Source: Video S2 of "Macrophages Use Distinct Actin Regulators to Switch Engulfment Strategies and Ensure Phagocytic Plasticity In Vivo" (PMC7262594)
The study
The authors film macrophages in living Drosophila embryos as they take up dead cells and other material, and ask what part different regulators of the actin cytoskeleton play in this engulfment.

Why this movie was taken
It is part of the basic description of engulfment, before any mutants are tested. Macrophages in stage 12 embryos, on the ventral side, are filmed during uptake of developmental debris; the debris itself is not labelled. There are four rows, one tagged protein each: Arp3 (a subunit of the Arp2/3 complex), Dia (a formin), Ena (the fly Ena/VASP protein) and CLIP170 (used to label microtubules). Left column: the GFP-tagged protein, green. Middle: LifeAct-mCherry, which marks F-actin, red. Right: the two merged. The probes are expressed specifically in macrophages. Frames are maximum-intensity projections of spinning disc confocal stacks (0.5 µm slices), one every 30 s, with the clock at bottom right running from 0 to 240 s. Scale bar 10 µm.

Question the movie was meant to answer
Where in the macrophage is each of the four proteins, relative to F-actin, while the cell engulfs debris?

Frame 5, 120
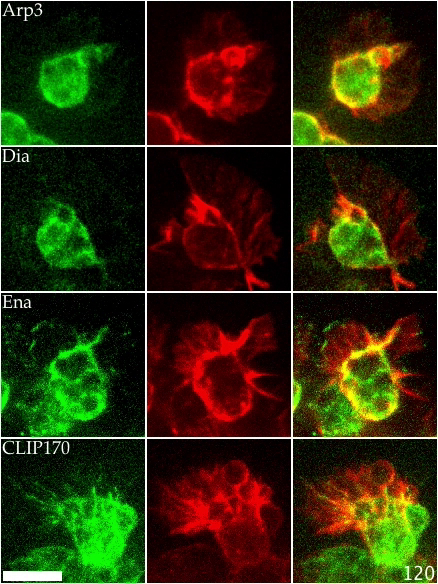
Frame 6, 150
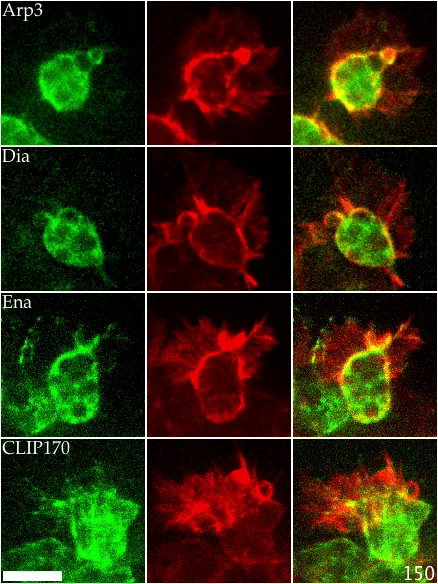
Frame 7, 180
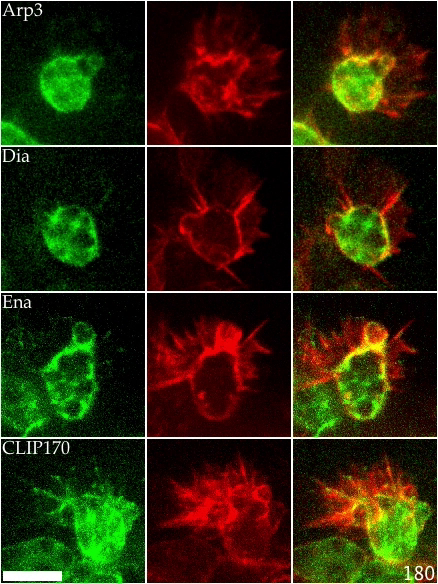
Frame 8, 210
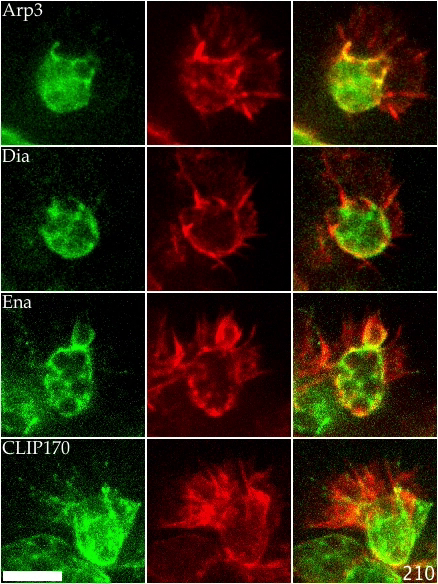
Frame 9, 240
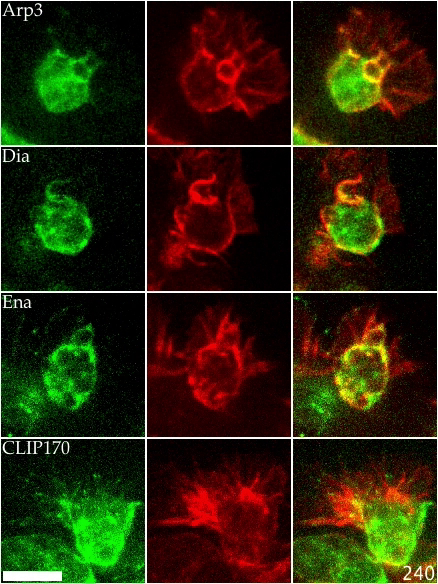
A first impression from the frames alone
Actin and Arp3 return to a compartment that had shed its coat. Seen: the void has thin F-actin at clock 150, more Arp3 around it at 210, and a crisp F-actin ring about 3 µm across with Arp3 at 240. The Arp3 gain appears one frame before the F-actin ring is clear. Established: repeated Arp2/3-dependent actin flashes occur on closed phagosomes in cultured mammalian macrophages, as cited in the earlier notes. Inference: the same may occur in a fly embryo in vivo, and it could delay fusion or move the compartment. A new cup overlapping it in projection is the main alternative.

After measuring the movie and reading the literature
Actin coat reappears around one engulfed compartment
In one fly embryo macrophage, a 3 µm compartment at the cell edge, probably just engulfed, had no detectable actin on its inner side for at least two frames, then gained a full actin ring with the actin-nucleating protein Arp3 rising alongside, not first.

Sealing, depth and what happens after 240 s cannot be tested in this movie, and my attempt to measure a repeat elsewhere failed. What follows rests on one event in one Arp3 cell, with the full ring in the last frame only.

Macrophages in the fly embryo wrap debris in an actin-rich cup, and the cup's actin is expected to come off once the particle is inside. The first reader proposed that one engulfed compartment lost its coat and got it back, with Arp3 leading.

The rise of actin is real in the pixels. A dark, round, 3.2 µm compartment can be followed from 150 to 240 s with small steps and constant size. On its cytoplasm-facing side the F-actin ridge is 0±9, -8±7, 35±7 and 106±8 grey levels at 150, 180, 210 and 240 s. The final ring is concentric with the Arp3 void. Of 493 dark voids measured the same way, one, an open Dia cup, scores higher. Cell-wide red signal falls meanwhile.

The claimed order is wrong. On the inner arc Arp3 does not rise at 210 s (peak 163, then 165) but at 240 s (209); beside the cortex both rise at 210 s.

Several readings weaken the wider claim. Only the inner face is bare at 150 s; the outer side stays bright. Signal over the lumen rises from 210 s, and the neighbouring second compartment brightens again at 240 s, so this may be a local actin burst. The link to the cup of 90-120 s, the one shown in Figure 1B, is by eye. An open pocket closing only at 240 s would look similar (about 0.3); I give actin returning to an internalised compartment about 0.45.

In Video S1 a labelled corpse in the left macrophage has a bright cup until 7.5 min, weak actin at 8.5 min, bright actin again at 10-10.5 min and weak actin by 11.5 min. This is by eye, while cortical actin is bright. The arrowed corpse in that movie shows no full second ring by eye, and the Dia cell's first void shows no clear return.

The paper, as far as read, reports cup localisation only. Repeated 'actin flashes' on phagosomes are known and reviewed; I found no report in embryonic fly macrophages among open papers. What is left as new is one candidate case in vivo. Cause and function are untested. A phagosome membrane marker with labelled debris, unprojected stacks and longer filming would decide it.

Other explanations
1. Still-open pocket or late cup closure: the void at 150-210 s is an invagination or gap under the second cup, and the 240 s ring is its first full closure. For: abuts the cortex; a second F-actin-rich cup docks on it at 150 s ((96,53)) and brightens again with it at 240 s; the 120-to-150 s identity is weak. Against: rounded constant-size void with Arp3 signal round it at 150 s. About 0.3.
2. A new cup or ruffle at another depth projected over the old void. For: slices are merged; lumen red rises from 210 s. Against: ring and void agree in centre within about 1 px and in radius. About 0.13.
3. Folding, contraction or z-movement bringing existing cortical actin round it. For: actin rises first next to the cortex (south-east), and both compartments brighten together. Against: the arc facing cytosol gains most. About 0.1.
4. Noise, bleaching, focus or display artefact. Against: outlier among 493 voids and opposite to the cell-wide trend. About 0.02.

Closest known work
Nearest opened: PMC7946854 (passages), a review describing transient actin polymerisation round phagosomes, 'actin-flashing', repeated in waves and proposed to block phagosome-lysosome fusion under cargo overload (citing Liebl and Griffiths 2009). Same: transient, repeated F-actin on phagosomes. Left as new: only the setting, one candidate event in a living fly embryo with Arp3 co-imaged.
PMC7744523 (passages): human HL60 cells; phagosomal F-actin must disappear for lysosome fusion. Differs: loss, not return.
PMC7612538 (keyword passages): efferocytosis in fly embryo macrophages; no actin-dynamics passage returned. Same cell; no actin coat.
PMC3972680 (opening only): phagosome maturation in adult fly hemocytes; no actin in the opening.
Liebl and Griffiths 2009, Yam and Theriot on repeated actin cycles on phagosomes, and the 'F-actin flashes on phagosomes' paper were searched by title and not found; the last two are leads from memory.

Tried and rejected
Arp3-before-F-actin order: tested on inner, outer and south-east arcs and rejected. Whole-cell brightness and panel registration as causes: rejected. First measurement script failed on panel width and was corrected. Automatic tracking of Annexin V corpses in mmc2 failed: it jumped to an uneaten neighbour (left cell) and lost the arrowed corpse after 10.5 min; those later numbers are discarded and only the visual reading is used. Dia row: void after the 90 s cup loses F-actin (closure 81, 63, 9 at 90, 120, 150 s) with no clear return by 240 s, when a new open cup forms. Ena row: F-actin puncta near vacuoles at 210-240 s, no closed ring seen on internal vacuoles. CLIP170 row: high-scoring voids not inspected one by one.

